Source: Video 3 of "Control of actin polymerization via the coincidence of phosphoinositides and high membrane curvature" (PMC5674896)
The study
The authors use purified proteins, frog egg extracts and cultured mammalian cells to ask how membrane lipids (phosphoinositides) and membrane curvature affect actin assembly. Part of the work concerns OCRL, a phosphatase that removes a phosphate from PI(4,5)P2 and is deficient in Lowe syndrome.

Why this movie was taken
It compares actin in living human retinal pigmented epithelial (RPE-1) cells with and without OCRL. Left panel, labelled Control RPE: control cells. Right panel, labelled OCRL KO: cells made OCRL-deficient by CRISPR-Cas9 nickase editing of exon 9. Both express F-tractin, a fluorescent probe for actin, shown in inverted grey (darker means more signal). Spinning-disk confocal, 100x objective, 37°C; each frame is a maximum projection of 4 planes 0.2 µm apart, taken every 2 s for 4 min. The scale bar length is not stated for the video; the matching figure uses 10 µm bars for its main images.

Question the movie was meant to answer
How do the distribution and movement of F-tractin-labelled actin compare between control and OCRL-knockout cells over 4 min?

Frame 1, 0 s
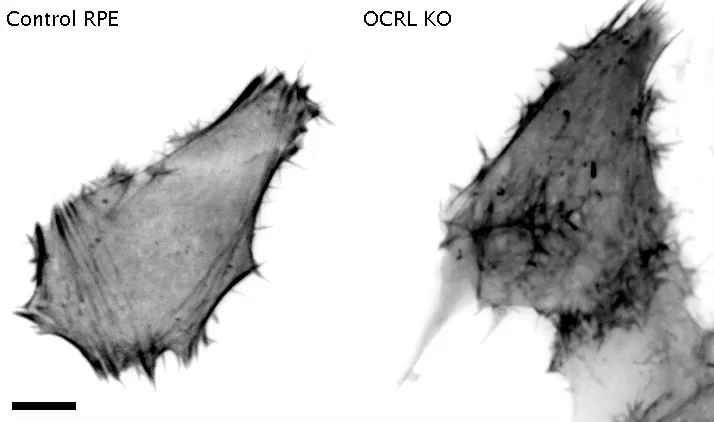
RPE-1 cells hold their shape with actin filaments that assemble, are pulled on by myosin and are taken apart, and membrane lipids help decide where assembly starts. From other work, PI(4,5)P2, together with Cdc42 and curvature-sensing proteins, activates N-WASP and so the Arp2/3 complex, which nucleates branched actin. OCRL normally converts PI(4,5)P2 to PI4P on newly formed endocytic vesicles and endosomes, so its loss should leave those membranes able to keep nucleating actin. The movie tests whether actin becomes misplaced or moves differently without it.

At the start, the control cell keeps most of its filaments in a contractile, adherent cortex: thick bundles line its inward-curving edges between probable adhesion sites, parallel stress fibres cross one side, short spikes fringe the margin, and the interior has only faint puncta. The knockout cell also has edge bundles and spikes, but its interior carries dense puncta, a short rod, a branched cluster of thick strands with curved pieces around a pale, possibly vacuolar space, and a rough mesh toward its paler neighbour. Some of these could be actin on internal membranes, but others could be dorsal ruffles or cell-contact protrusions, since the projection merges planes and no membrane is marked. Differing probe expression also makes overall darkness a poor measure of actin amount; movement should help separate these possibilities.

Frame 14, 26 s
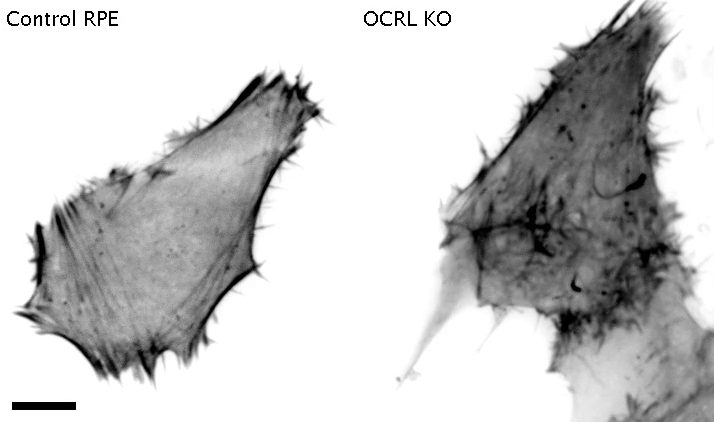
In the knockout cell, the short rod turns out to be a growing actin comet, probably driving a vesicle through the cytoplasm. Actin is added at its leading end, which curves round toward the cell margin, while the older part stays on the path already travelled and fades within about 20 s. This argues against a rigid bundle sliding along or a ruffle. If the bar is 10 µm, the tip averages nearly 0.5 µm/s. From about 20 s the tip broadens without clearly slowing, so more actin is probably being nucleated per distance travelled.

The curved piece beside the pale space also extends before thinning away, and another comet appears lower in the interior by 22 s and lengthens. Persistent PI(4,5)P2 on endocytic membranes could drive such assembly: in Lowe syndrome fibroblasts, comets depend on N-WASP and Arp2/3, and most start on endocytic vesicles that keep their clathrin coat (PMC4358339). No lipid or cargo is marked here, though. The branched cluster is remodelled but persists, so it may have another origin. The control cell's bundles and puncta barely change.

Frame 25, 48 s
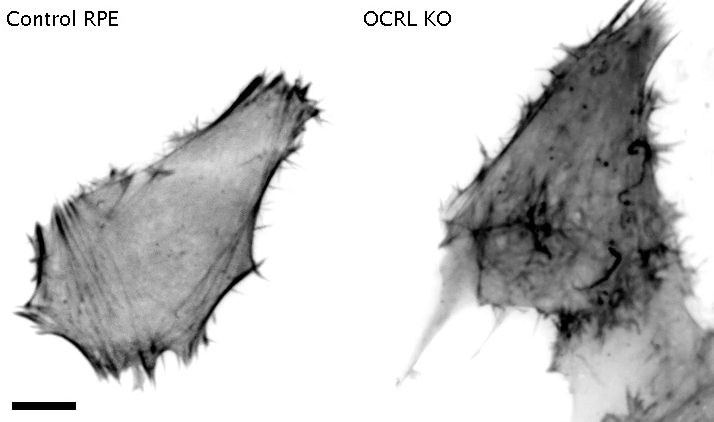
The knockout cell keeps nucleating actin at moving sites, and its comets now steer through sharp turns, as expected if a membrane-bound patch drives each one. The first comet runs to the cell margin by about 34 s, follows it toward the narrow end at close to its earlier pace, then bends back inward into a hook, so meeting the cortex redirects it without stopping it. The lower comet extends steadily at roughly 0.5 µm/s (assuming a 10 µm bar), then turns sharply by 48 s. Its oldest segment thins while remaining on the travelled path, consistent with filament disassembly behind a nucleating front. The turns could reflect obstacles or uneven nucleation around a vesicle.

A punctum near the first comet's tail becomes a small curved comet by 44 s, suggesting that some puncta are early nucleation sites. Curls or rings also appear near the neighbouring cell and toward the narrow end; these may be looping comets or actin-coated vesicles. The branched cluster stays put, unlike the comets, and the control cell forms no comets.

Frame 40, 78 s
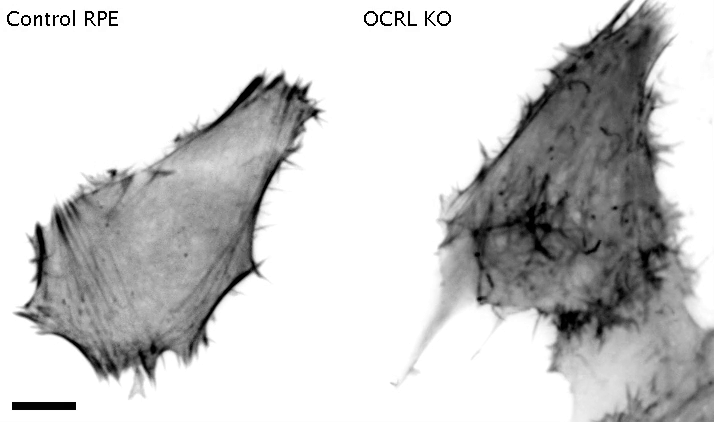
The knockout cell is replacing its comets rather than maintaining long-lived ones: old tails disassemble while new actin fronts start elsewhere. A punctum that sat still until about 58 s sends out a front by 60 s, which heads toward the margin and curls back as the punctum thins. Another punctum appears near the left edge by 68 s, becomes a rod within 4 s and reaches the cell corner by 78 s, at roughly 0.4 µm/s if the bar is 10 µm. These starts strengthen the idea that some puncta are nucleation sites not yet propelling.

The first comet's hook curls into a tight ring at the margin by about 54 s and fades, ending its run. The small curved comet also closes a ring by 50 s, but its front leaves that ring, travels about 2 µm inward and stops as a compact focus from about 64 s while the ring fades. The ring was therefore a looping path, not an actin-coated vesicle, and a comet can become a static focus.

The lower comet's front doubles back as a thin trail toward the branched cluster and thickens a few micrometres short of it, from 58 s, into a rod that stops lengthening by about 64 s. A curved segment grows from the rod's other end from about 74 s, probably from the same site. The cluster and the control cell's bundles persist, and the control still forms no comets.

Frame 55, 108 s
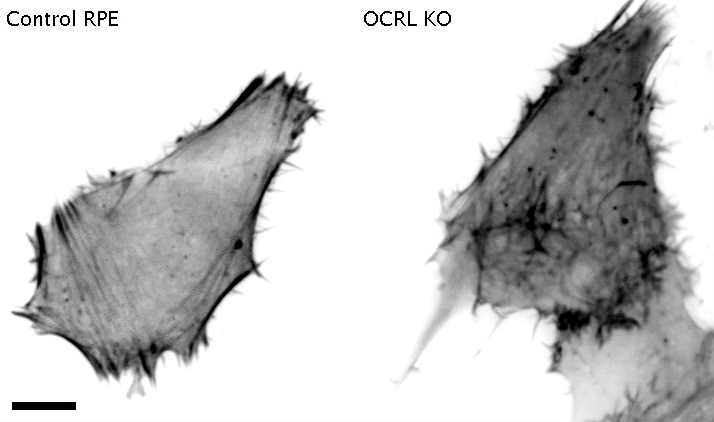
The knockout cell's stalled comet has become motile again and makes its longest run so far. Its front leaves the stalled rod, which lies between the branched cluster and the right margin, winds through an S-shaped path and heads for that margin by 108 s, at about 0.5 µm/s if the bar is 10 µm. A dense front ahead of a thin trail that still traces the route back some 20 s fits continuous nucleation at a moving membrane patch with filament turnover behind it.

The comet at the corner pushes past the cell edge: from 82 s it drives out a finger about 1.5 µm long by 94 s, then its actin fades while the finger remains. In fibroblasts overexpressing a PI4P 5-kinase, a comet has likewise been seen to evaginate the plasma membrane (PMC4358339). A thinner comet crosses the narrow end from about 94 s, meets the right margin by 102 s and turns along it, so the cortex can also deflect comets. New puncta appear near the right side and narrow end; one gains a short tail by 108 s. The pale neighbour briefly shows a thin, curved, comet-like thread, so such structures may not require strong probe expression.

The control cell also builds a compact actin focus beside its concave edge between about 94 and 106 s. It shows no tail, so control cells can apparently form actin foci without launching comets, though this one is still young.

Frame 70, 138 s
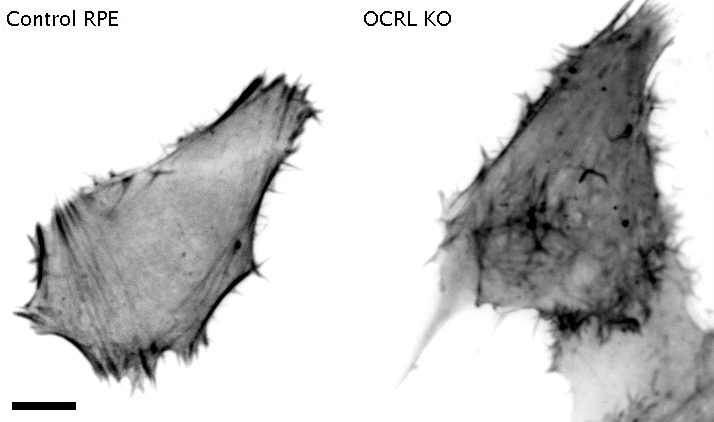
The knockout cell keeps its longest-running comet alive by steering it back inward. Its front meets the right margin at about 112 s, makes a U-turn by 118 s, then crosses the interior and arches toward the cell centre by 138 s. The thin actin loop left behind is traced at 124–128 s and largely gone by 132 s, as expected if filaments disassemble in place.

A second comet grows out of the branched cluster from about 120 s, at roughly 0.5 µm/s (10 µm bar assumed). Its thin front meets the long-running comet's dense front nearly head-on at about 134 s, and it mostly fades by 138 s. The cluster may thus harbour membrane nucleation sites among longer-lived bundles.

The comet that reached the margin near the narrow end also turns back inward, drawing a thin trail until 120 s. Its tip thickens abruptly at 122–124 s, then hooks round to the margin again and broadens there, so nucleation probably rises within one run while the speed stays near 0.5 µm/s. The short-tailed punctum only sends out a fine, winding tail that fades by about 124 s. A large punctum near the right margin stays put without a tail, so not every focus becomes propulsive.

The control cell's focus likewise stays in place, tailless and slightly smaller, while its bundles persist.

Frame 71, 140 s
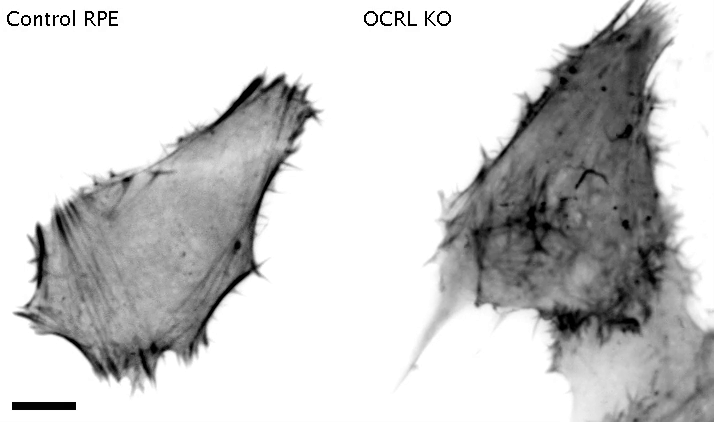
The knockout cell's long-running comet keeps growing only at its front. The dense leading end advances about 1 µm toward the cell centre in these 2 s, or about 0.5 µm/s if the bar is 10 µm, so the U-turn has not visibly slowed it. The rear end of the arch holds its position and thins slightly. The older actin therefore seems to stay largely in place, probably anchored in the surrounding cytoplasm, while new filaments push the presumed membrane patch forward.

The large stationary punctum now has a small bulge on one side. A smaller punctum between it and the right margin becomes much more distinct. Either could be an early nucleation site breaking symmetry before launch, but one frame cannot separate that from a second focus arriving or moving into the imaged planes.

At the branched cluster, a dense actin patch appears within this single interval on the side facing the oncoming comet, less than 3 µm ahead of its front. It could be a burst of local assembly or actin entering the imaged planes; the gap leaves no sign that the comet caused it. The cluster's main strands and the control cell's bundles and focus do not visibly change.

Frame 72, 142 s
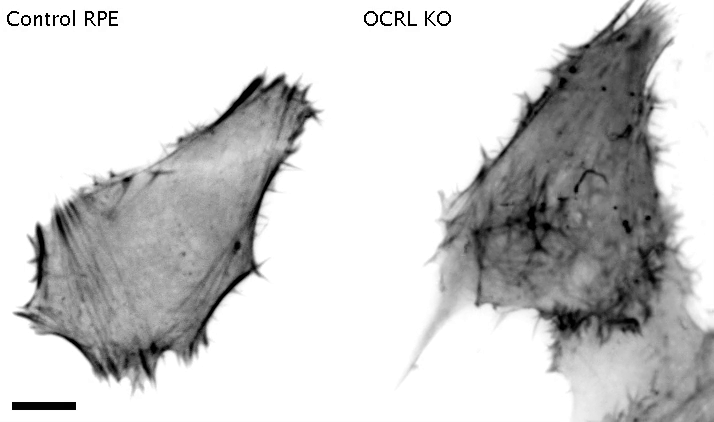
The knockout cell's large punctum is starting to extend: its side bulge has become a distinct second lobe, and the pair now spans nearly 1 µm more toward the cell base (10 µm bar assumed). The first lobe stays put, so new actin is probably being added on one side, as symmetry breaks before launch. A second focus emerging beside it would look similar, so sustained travel is the test. The neighbouring punctum near the right margin also gains actin but has no tail.

The long-running comet still grows at its front, now heading more directly toward the cell base. It advances only about 0.6 µm, little more than half the previous step, and its tip thickens slightly. Nucleation may be outpacing movement there, though one interval cannot establish slowing. Its rear end stays fixed as the arch thins.

The hooked comet by the right margin thins at its thick end while a fine strand now reaches back inward beside its old tail, so its front is probably turning round again rather than simply disassembling. The new patch beside the branched cluster persists and darkens slightly, so it was not a one-frame flicker. The cluster's main strands and the control cell's bundles and focus do not visibly change.

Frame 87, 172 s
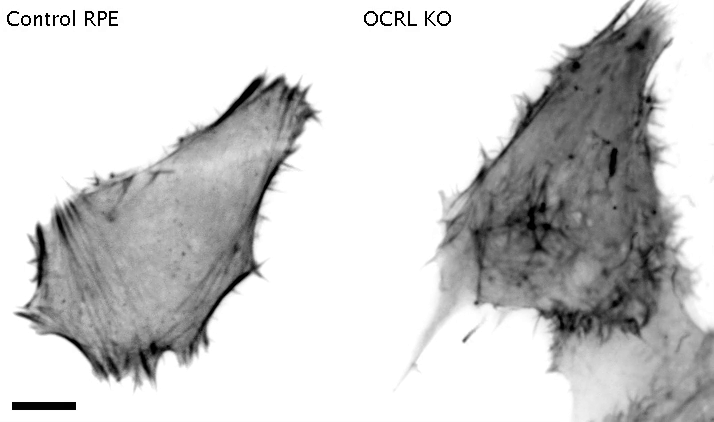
The knockout cell's lobed punctum passes the test of sustained travel: by 148 s it has launched a comet toward the cell base, and the tail it leaves is nearly gone by 156 s. A new rod beyond it grows back toward the right margin from about 160 s, and may be the same comet turning. The right-margin comet runs inward as a thin trail and closes a small loop by 156 s.

The long-running comet's front almost stops at 144–148 s. Its arch then continues as a faint ring by 156 s, and from the far side a front, probably the same one, moves toward the narrow end and thickens into a dense rod about 4 µm long by 172 s (10 µm bar assumed), so nucleation probably rises while it moves. The patch beside the cluster fades by about 156 s. A comet also runs through the pale neighbour, strengthening the case that probe level is not the cause.

Outside the cell corner, an actin-dense process with its darkest end outermost appears from 146 s. Its tip advances only about 0.07 µm/s to 166 s, far slower than the comets, so it may be a filopodium-like protrusion rather than a free comet.

The control cell's focus dims steadily from about 140 s and is nearly gone by 172 s, never having formed a tail, while its bundles and the knockout cell's cluster persist.

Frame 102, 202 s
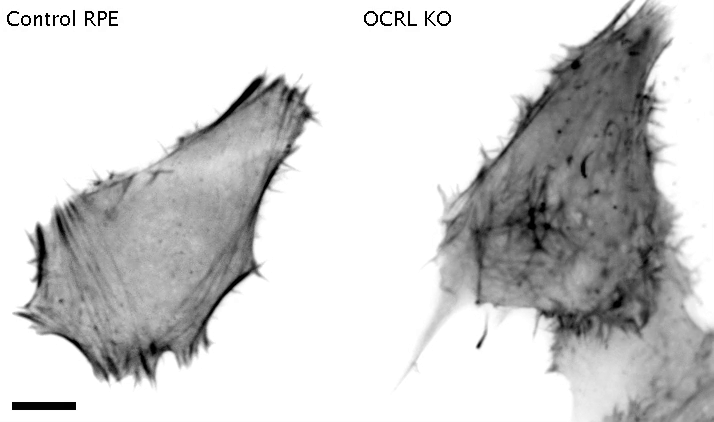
The knockout cell's dense comet makes another hairpin turn while its old track disassembles in place. The rod grows toward the narrow end at about 0.5 µm/s (10 µm bar assumed), bends by 182 s and doubles back by 188 s. Its front then nearly stalls until 192 s, while the hook behind it thins to a faint outline by 202 s. The density I read as rising nucleation is therefore not sustained; assembly probably falls or becomes uneven around the turn.

A short streak appears past the hook at 196 s and grows at about 0.5 µm/s into a dense, curved comet heading toward the cell base. It may be the same membrane patch re-accelerating, but the gap between them leaves a new launch possible.

Near the right margin, an actin focus forms by 182 s and fades by 196 s without a clear tail, so nucleation can also abort here. The branched cluster persists, and the control cell's bundles stay in place without comets.

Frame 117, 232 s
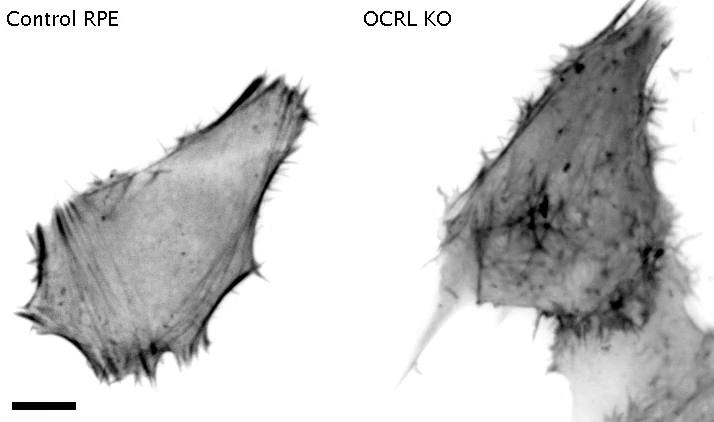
The knockout cell's dense comet runs down in the interior instead of at the margin. Its front bends toward the branched cluster and advances about 3 µm by 208 s (10 µm bar assumed), but the new segment is already much thinner. It slows by 212 s and stops extending by about 216 s, and the trail is nearly gone by 228 s. Nucleation probably faltered before disassembly erased the track, perhaps as the membrane patch lost its activators, although a patch leaving the imaged planes could look similar.

The cluster's nearest node swells from 228 s, but a gap of several micrometres leaves renewed local assembly as likely as the comet's arrival. A nearby punctum gains a short tail by 212 s, then condenses into a dense oval without travelling. At the right margin, where neighbour contact complicates interpretation, actin accumulates from 208 s and forms short, curved rods by 228 s.

The control cell keeps its bundles; some puncta become clearer, but none launches a comet.

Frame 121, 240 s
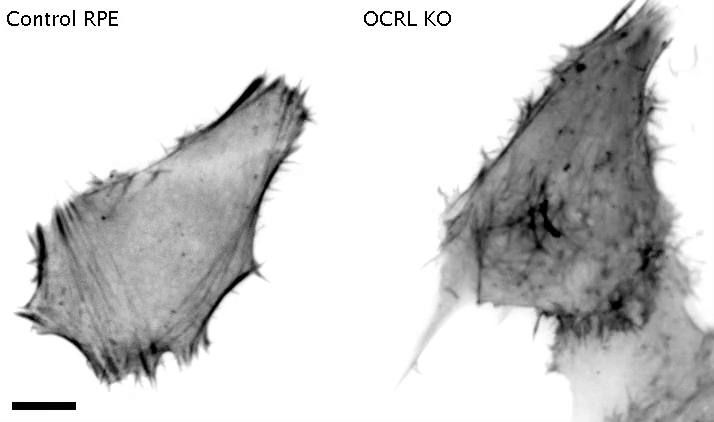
The knockout cell ends the movie launching another comet, this time from the swollen node of its branched cluster. From 232 s, actin extends out of that node toward the cell base and, by 238 s, bends away from the cluster into a thick curved rod. Its front covers almost 4 µm in 8 s, about 0.5 µm/s (10 µm bar assumed), although the steps are uneven. The rear stays within the cluster, so the new filaments are probably added at the front. This strengthens the idea that nucleation sites lie among the cluster's longer-lived bundles, but cannot show whether the site is new or the faded comet's patch reactivated.

Near the narrow end, a short curved streak appears at the concave edge from 236 s, perhaps another comet. The right-margin rods merge and partly thin, while the dense oval stays put.

The control cell still keeps its actin in stable bundles and launched no comet in 4 min. That contrast fits misplaced membrane-driven assembly without OCRL, though only one main cell per condition is shown and PI(4,5)P2 was not imaged.

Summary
RPE-1 cells divide their actin between stable contractile bundles and short-lived assemblies. In the control cell, edge bundles and stress fibres persist for 4 min, and a focus that builds from about 94 s fades between about 140 and 180 s without forming a tail. The OCRL-knockout cell keeps similar edge bundles but also repeatedly launches actin comets. The first grows by 26 s, and several run by 78 s. A long-running comet restarts from a stalled rod at about 74 s, makes a U-turn at the margin at 112–118 s, arches inward by 140 s and almost stops at 144–148 s. A dense rod, probably its continuation, forms by 172 s and makes a hairpin turn by 188 s; a comet running on beyond it fades by 228 s. Others leave the branched cluster at about 120 s and at 232–240 s. Fronts advance at close to 0.5 µm/s (10 µm bar assumed), while older actin disassembles in place within tens of seconds. This fits nucleation at moving membrane patches. In Lowe syndrome fibroblasts such comets depend on N-WASP and Arp2/3 (PMC4358339), and persistent PI(4,5)P2 probably sustains them, although none of these was imaged here.

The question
Control actin stays mainly in cortical bundles and stress fibres, with faint puncta and little movement. The knockout cell adds dense interior puncta, a persistent branched cluster and comets that travel, turn, fade and are replaced. Frames at 0, 78, 140, 172 and 240 s show the difference in distribution; intervening frames show the movement. Transient dark actin occupies about 3% of the knockout interior at any time against about 0.4% in the control, with the caveat that display contrast may differ. The movie answers the descriptive question clearly for these cells, but only partly for OCRL's effect in general: one main cell per condition is shown, and the knockout cell contacts neighbours. It contains no rescue, but a companion movie from the study (Video 4) shows an untreated knockout cell full of comets beside a knockout cell expressing mCherry-OCRL with almost none. Probe level is an imperfect explanation, since the paler neighbour also forms comets. The movie does not identify the membranes or test whether excess PI(4,5)P2 causes the comets.

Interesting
1. The branched cluster persists throughout but launches comets (about 120 and 232 s), and a dense patch flares beside it at 140–156 s. Longer-lived bundles may trap vesicles or concentrate nucleators. Confidence is moderate that comets start there, low about why. Image endosome markers and N-WASP with the actin, then inhibit Arp2/3 or formins separately.

2. Some puncta wait before launching, such as those that start moving near 60 and 144 s, whereas others fade or stay put, including the control focus. The reverse also occurs: a looping comet becomes a static focus at about 64 s. Launch may require a threshold of nucleator or broken symmetry. Confidence is moderate. Track PI(4,5)P2, N-WASP and actin on individual foci, and acutely recruit active or phosphatase-dead OCRL.

3. The cell edge has several effects on comets. It deflects some, at about 34–48, 102–110 and 112–118 s, while the corner comet pushes out a finger of about 1.5 µm at 82–94 s. A slow, actin-dense process is then seen beyond that corner from 146 to about 220 s; whether it is related is unknown. Local membrane tension or cortex could decide between turning and protruding, and density varies more obviously than speed. Confidence is high for turning and for the finger, low for mechanism. Use fast three-dimensional imaging with membrane and cargo markers, and compare cells on micropatterns.

